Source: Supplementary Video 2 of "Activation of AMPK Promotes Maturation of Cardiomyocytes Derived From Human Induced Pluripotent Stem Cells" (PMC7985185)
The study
The authors differentiate human induced pluripotent stem cells into cardiomyocytes (hiPSC-CMs) as a monolayer, by switching Wnt signalling on and then off with small molecules (CHIR99021, then IWP2). They test how activating the energy-sensing kinase AMPK with the drug AICAR affects the cells' structure, mitochondria and metabolism.

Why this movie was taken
It is part of the basic description of the cell culture. The cells were purified in lactate medium, dissociated on day 20 and replated on Matrigel-coated plates; the caption gives day 23 of differentiation. AICAR or vehicle treatment starts on day 23; the caption names no treatment, so these are probably untreated cells, but this is not stated. Single panel, greyscale, apparently transmitted light, with no fluorescent marker mentioned. Scale bar 1000 µm, printed in the frame. No clock is printed, and the frame interval and playback speed are not given; many frames in the file are repeats.

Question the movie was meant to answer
What activity, if any, does the replated cell layer show, where in the field, and with what pattern over time?

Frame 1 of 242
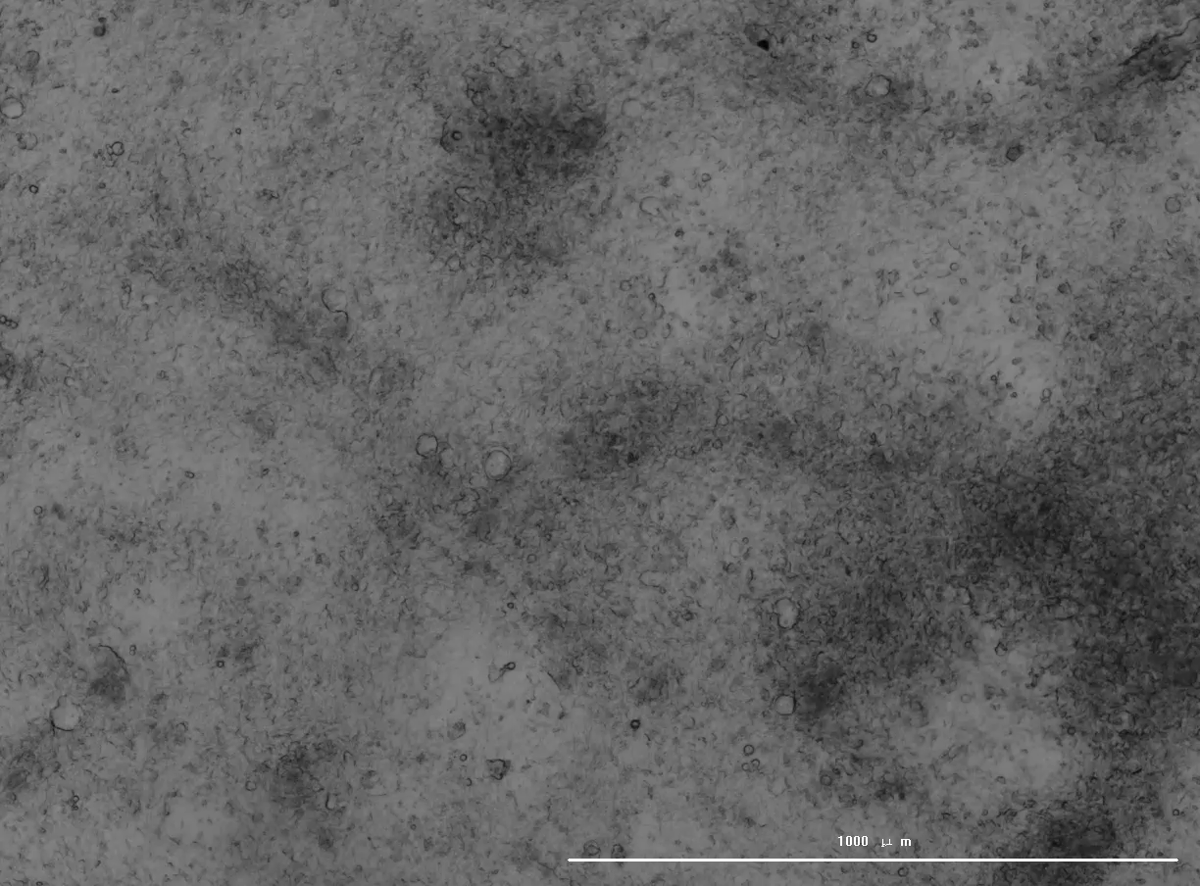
The replated cardiomyocytes have re-formed a continuous sheet on Matrigel, three days after being dissociated. Cells cover essentially the whole field, about 2 mm across, with no clear bare gaps. Denser, darker patches and bands grade into paler, thinner areas, probably because the cells settled unevenly and pile up or have drawn together in places. Small rounded bodies scattered over the sheet are probably dead or loosely attached cells left from replating, and the larger clear-centred ones may be blisters or vacuoles. Without a marker, contrast comes only from thickness and cell edges, so cell identity and sarcomeres cannot be read here.

In hiPSC-cardiomyocytes generally, spontaneous depolarisation opens L-type calcium channels, the calcium entering triggers further release from the sarcoplasmic reticulum, and myosin pulls on actin until calcium is pumped away. Gap junctions pass the depolarisation between neighbours, so a well-connected sheet can beat as one, while poorly coupled islands keep their own rhythm. Mitochondria supply most of the ATP as these cells mature, which is the capacity the study tests through AMPK.

A single frame cannot show whether this sheet is contracting or at rest. Later frames will test whether it moves, whether dense and thin regions move together, and whether the motion repeats.

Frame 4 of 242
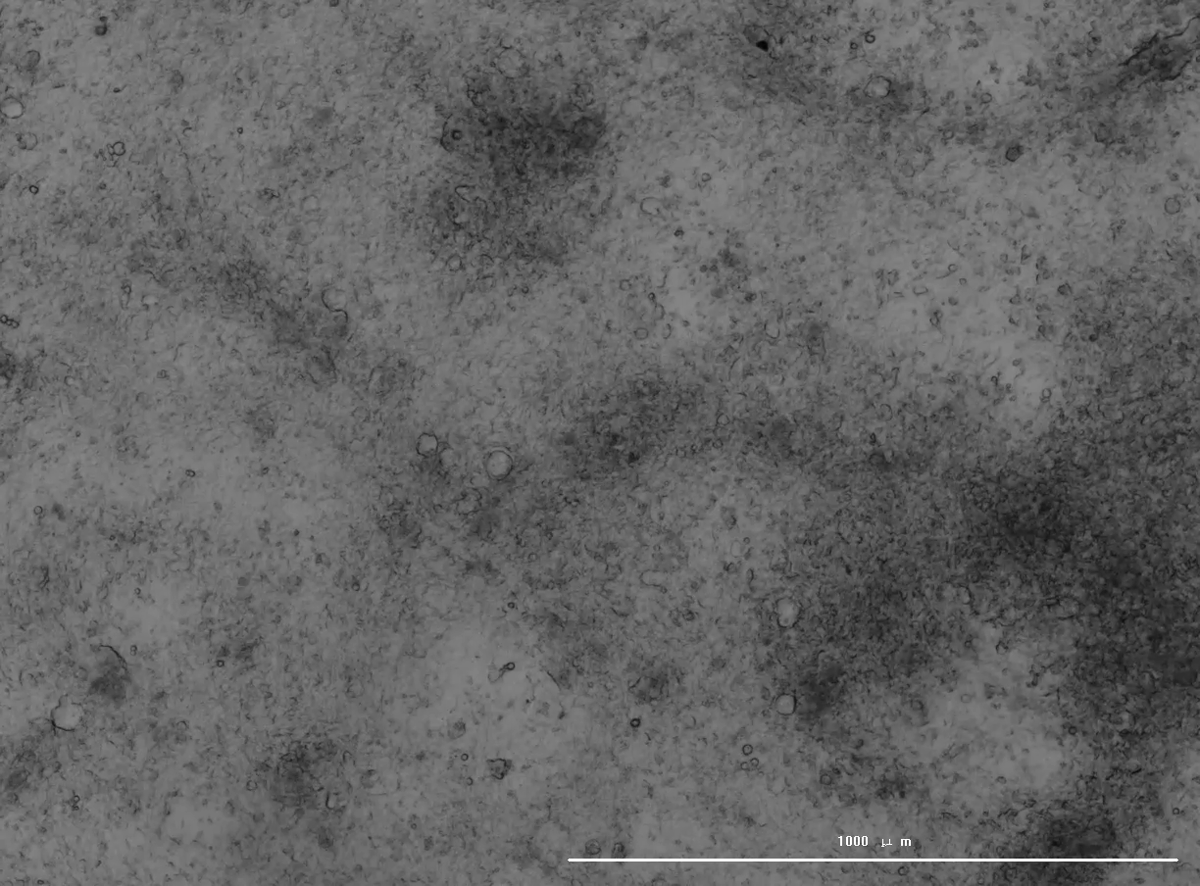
The sheet is deforming as contracting or relaxing cells pull on their neighbours, with its two sides moving toward each other. Cells on the left, including the clear-centred pair left of centre, shift rightward by about 1 to 2.5 micrometres, while those in the upper right shift about 1 to 2 micrometres back toward the middle. Converging movement of this kind cannot come from a drifting dish, which would carry everything the same way. The first three frames repeat one picture, so the stillness before the shift is not a pause in the cells.

The dense patches and the clear-centred bodies keep their arrangement, so the sheet is straining rather than migrating or detaching. Myosin shortening in some cells, passed on through their junctions, is the likeliest source, but elastic recoil after a contraction would also draw parts of the sheet together. To count as beating, the movement must reverse and recur.

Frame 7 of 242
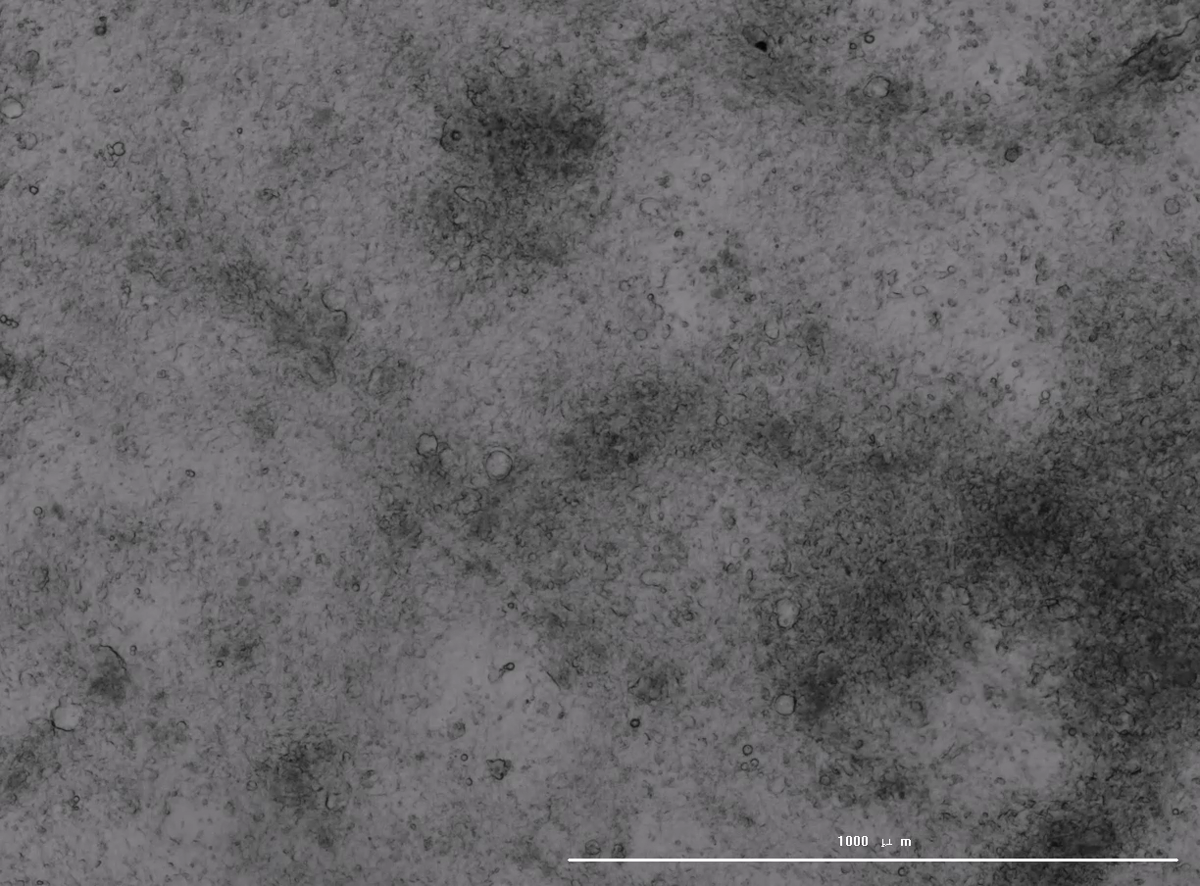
The right half of the sheet keeps moving while the left has almost stopped, so the strain is passing through different parts of the layer at different moments. Cells in the thin upper-right area and in the dense right-hand region slide together by about 2 micrometres toward the lower left, and the left half shifts by only about half a micrometre. The slight change in tone affects the whole field at once, so it comes from the recording and does not report cells thickening or shortening.

A slide shared by a thin area and the crowded cells beside it fits a continuous sheet whose cells are joined mechanically. It could be relaxation, with calcium being pumped back into stores while stretched neighbours recoil, or a slow pull by active cells farther toward the lower left. The clear-centred bodies and dense patches keep their arrangement. The movement is now too organised for still cells, but it has not yet been seen to repeat.

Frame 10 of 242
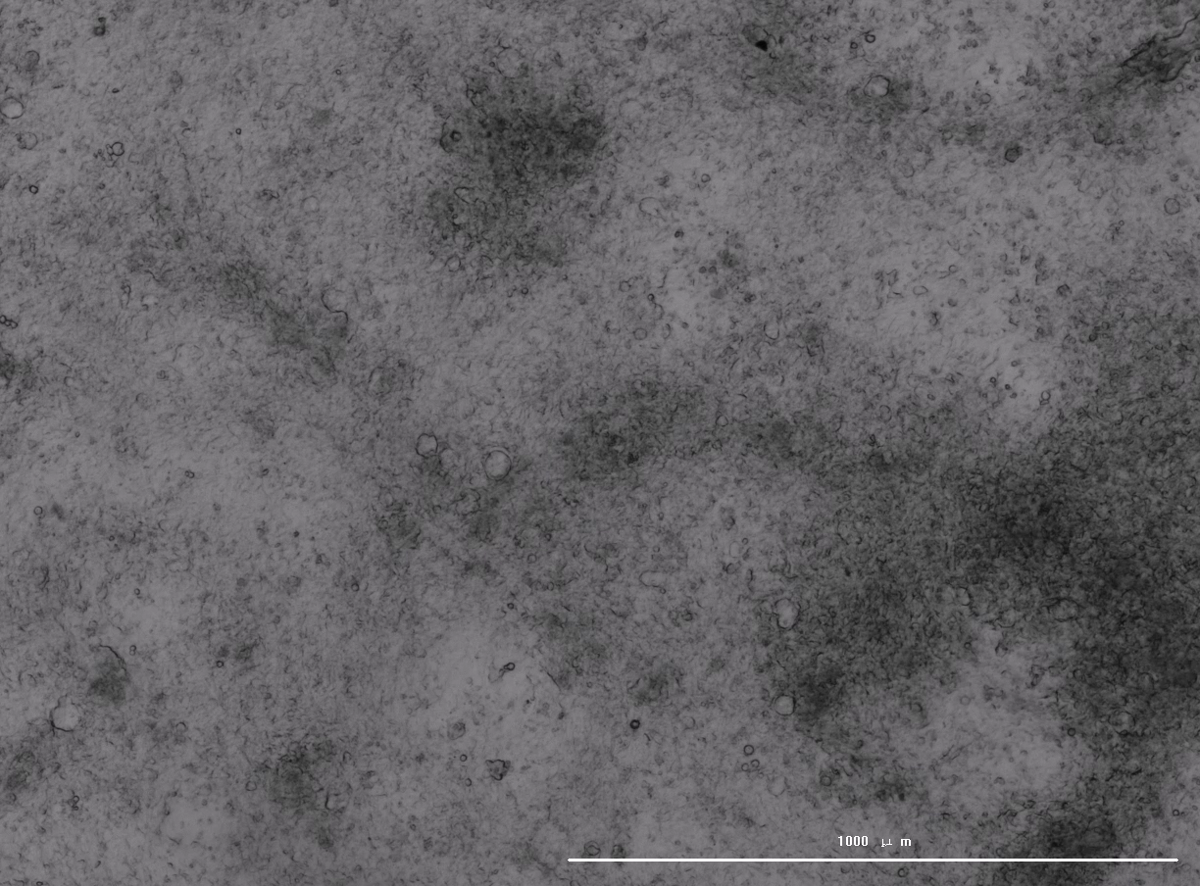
The movement has changed sides: the left and centre of the sheet now move outward, undoing the shift they made at the start, while the right slows. One of the clear-centred pair left of centre slips about 2 micrometres back to the left, the cells around the upper dense patch move about 1.5 micrometres, and the thin upper-right area shifts only about half a micrometre. The bodies bordering the dense right-hand region move about 1 micrometre.

Cells on the left have therefore gone one way and come back, which is the first reversal in the movie and the behaviour expected of a contraction that is released. Left and right do not follow the same time course. In hiPSC-cardiomyocyte monolayers on rigid plastic or glass, neighbouring areas often show multiphasic motion although their action potentials are the same, because stiffly attached cells with different strengths tug on one another (PMC9299844). Local direction therefore does not tell which cells are active. The reversal makes beating likely; recurrence would settle it.

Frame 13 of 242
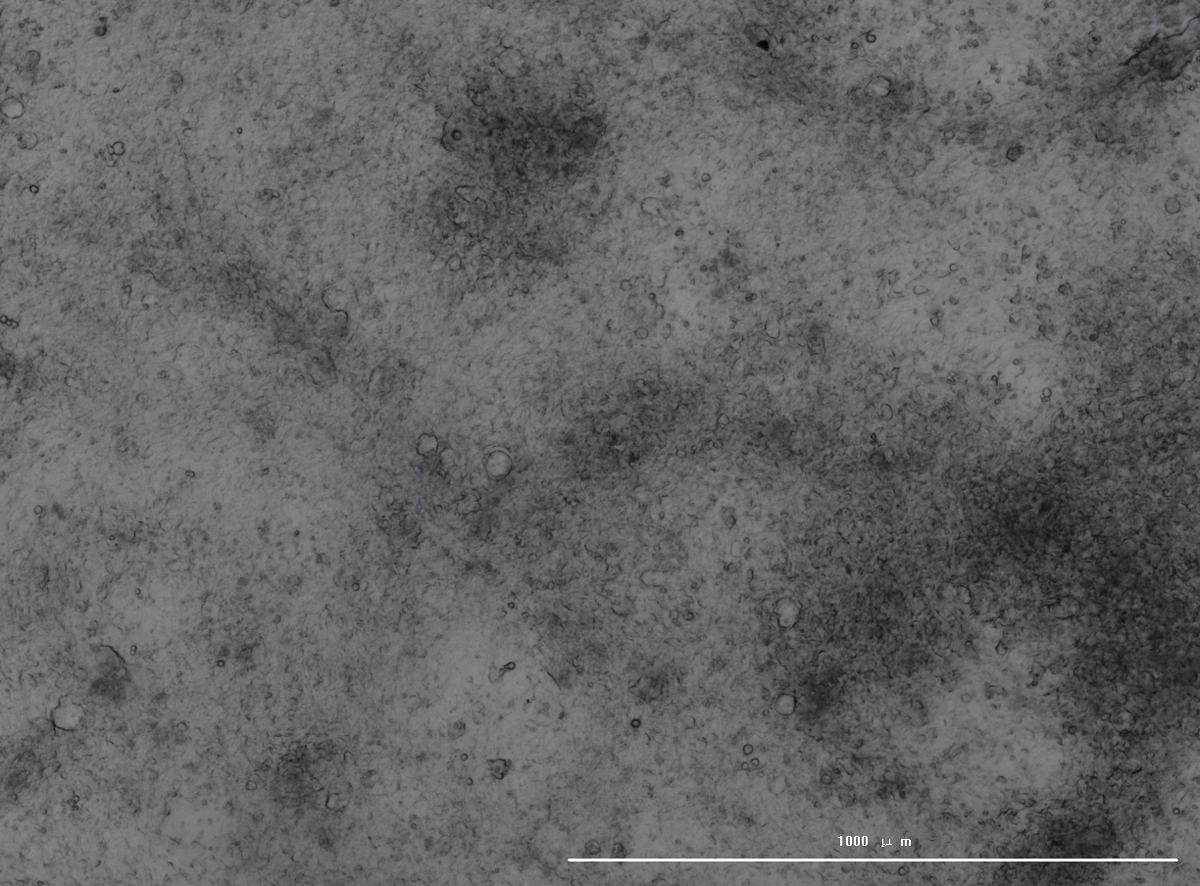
The whole sheet now moves in one quick stroke, the strongest movement so far. The thin area above the dense right-hand region, the crowded cells of that region and the thin patch beneath it travel about 2.5 to 4.5 micrometres toward the upper right, reversing the slower slide that carried them the other way. Cells on the left and in the centre go the same way by about 1 to 1.5 micrometres, so they take part, but less. A drifting dish would carry everything equally, so this is deformation of the tissue.

Contraction in these cells is usually quicker than relaxation, which makes this fast stroke the probable shortening phase, with calcium released and myosin engaged, and the slow slide before it the recovery. The pull would then come from active cells toward the upper right, though recoil cannot be excluded.

Most of the sheet now lies within about 1 to 1.5 micrometres of where it began at frame 1. Out, back and near its start is what one beat would look like.

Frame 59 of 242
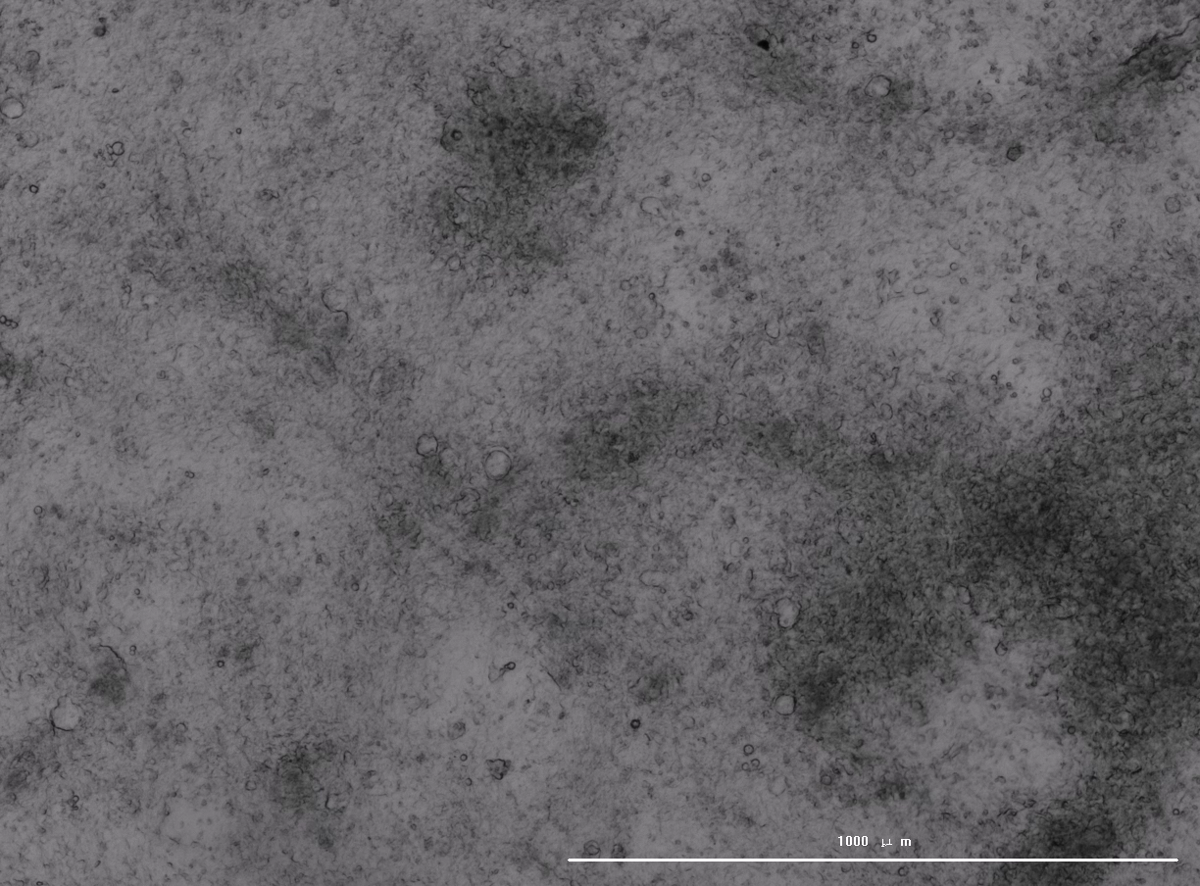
The cardiomyocyte sheet is beating spontaneously: the same stroke and slow return has recurred about four times in this stretch, once every 11 to 12 frames. The movement returns in the thin upper-right area, the crowded right-hand region, the upper dense patch and the left half alike, so cells across the whole field share one rhythm. Gap-junction coupling explains a common rhythm best; direct mechanical tugging may help to spread the motion.

Frame 59 falls at nearly the same moment of the beat as frame 13, just after the quick stroke, so most of the sheet has returned to within about a micrometre. The cells are not creeping, tearing or gathering into tighter clumps. Shortening is recovered each time, probably as calcium is cleared and the stretched sheet recoils on its Matrigel attachments.

Each beat is caught in only three or four distinct pictures, because most frames are repeats. Without a real frame interval, the spacing gives regularity but no rate in beats per minute.

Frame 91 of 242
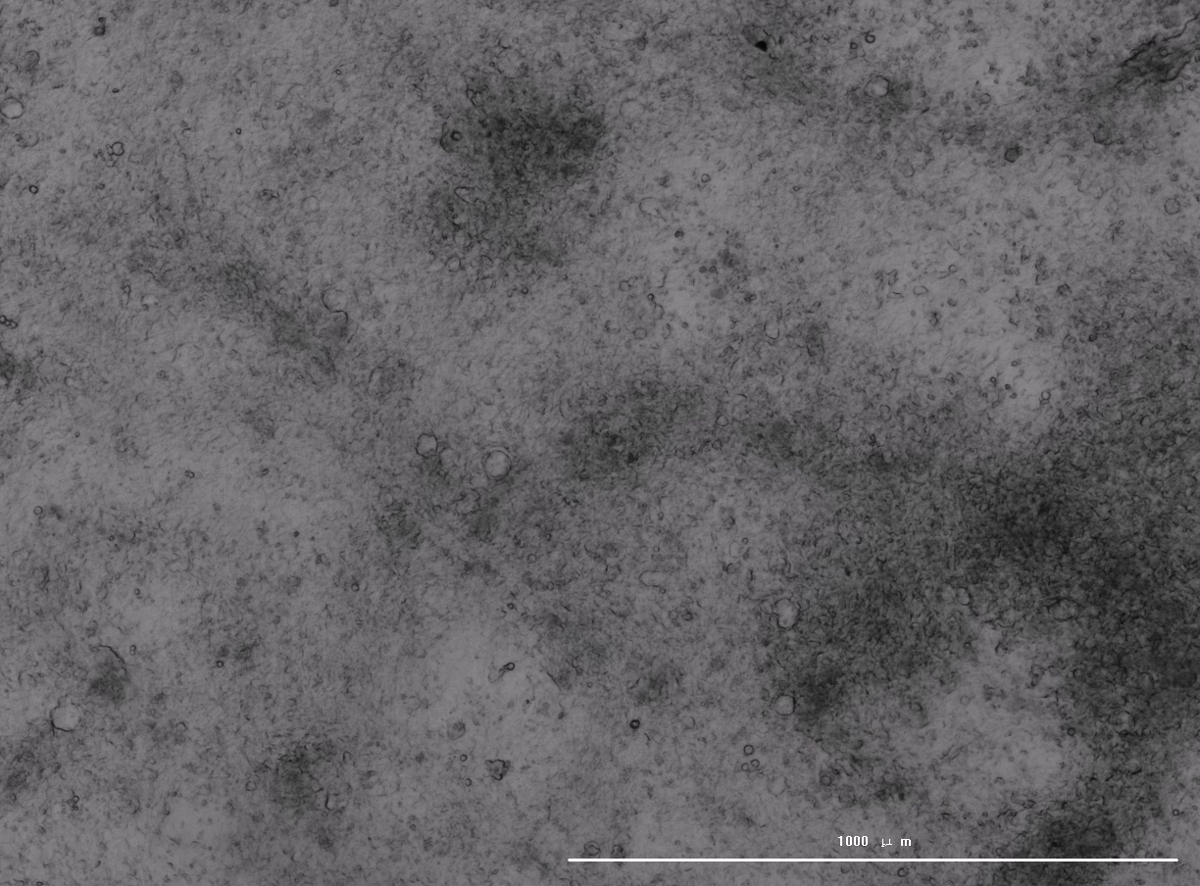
The sheet keeps beating at the same spacing, with almost three more beats since frame 59, and its structure shows no lasting change. This frame catches a different moment, just before the next quick stroke, so the right half lies about 2 to 4 micrometres farther toward the lower left than at frame 59. That includes the thin area above the dense right-hand region, the crowded cells inside it and the thin patch beneath it. The clear-centred bodies at its border shift by a little over a micrometre, and the pair left of centre by less than half.

The right side lingers near this position before each stroke, so the cells there are probably close to rest, with calcium low and little myosin engaged. The crowded cells move about as far as the thin layer, so crowding and attachment do not hold them still. The size of the movement still does not locate the strongest force, because active cells can carry passive neighbours with them.

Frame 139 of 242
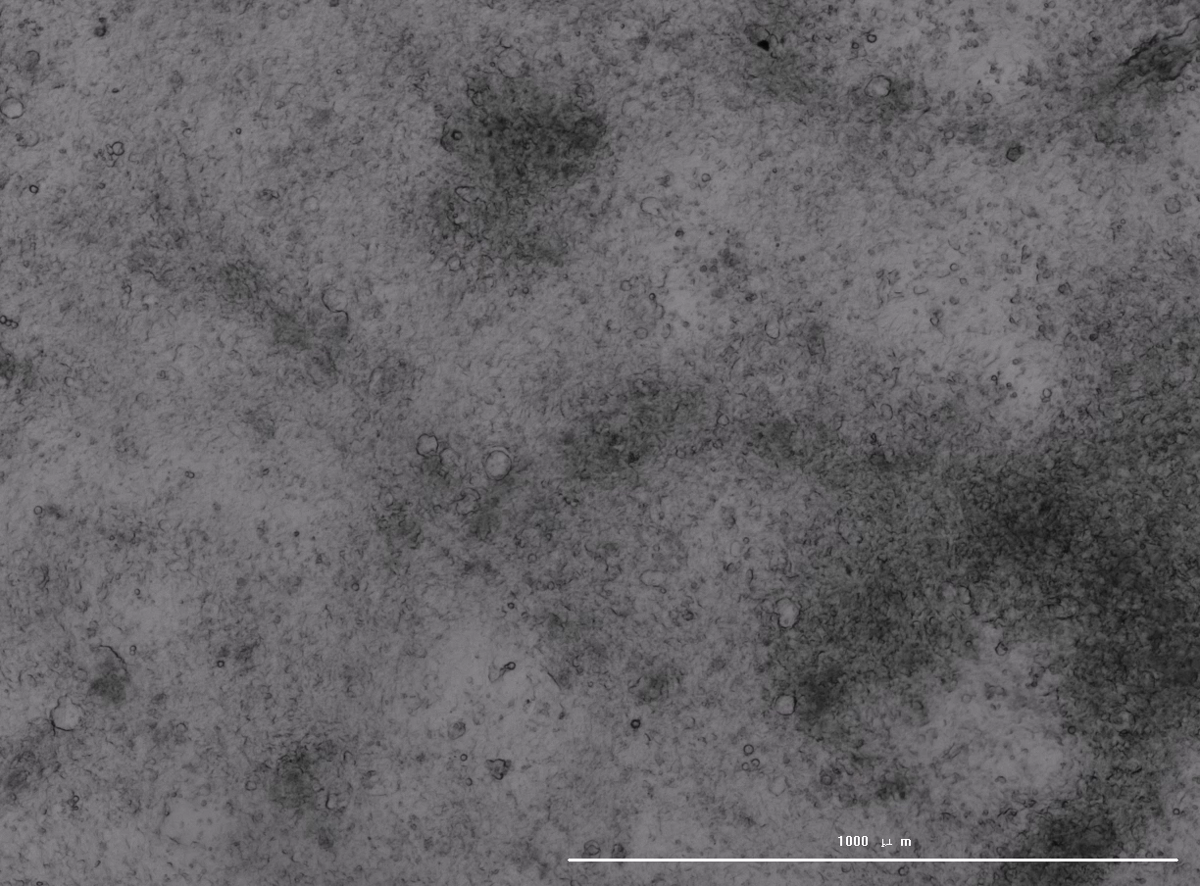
The sheet beats about four more times, and the stroke crosses it in order rather than arriving everywhere at once. Folding the pictures around this frame onto one cycle, the quick movement peaks first in the upper right and last in the lower left, about one seventh of a beat later. A graded delay over roughly 2 millimetres fits excitation passing from cell to cell through gap junctions. In other hiPSC-cardiomyocyte sheets a spontaneous excitation spreads in one direction, although contraction follows it after a variable interval (PMC7511828), so this mechanical delay is not itself a conduction speed.

Frame 139 is caught just after a stroke: the right half lies about 2 to 3.5 micrometres back toward the upper right compared with frame 91, and the pair left of centre differs by about half a micrometre. Nothing has torn or clumped. With three or four pictures per beat, the order assumes beats are no faster than the capture; otherwise the apparent direction would reverse.

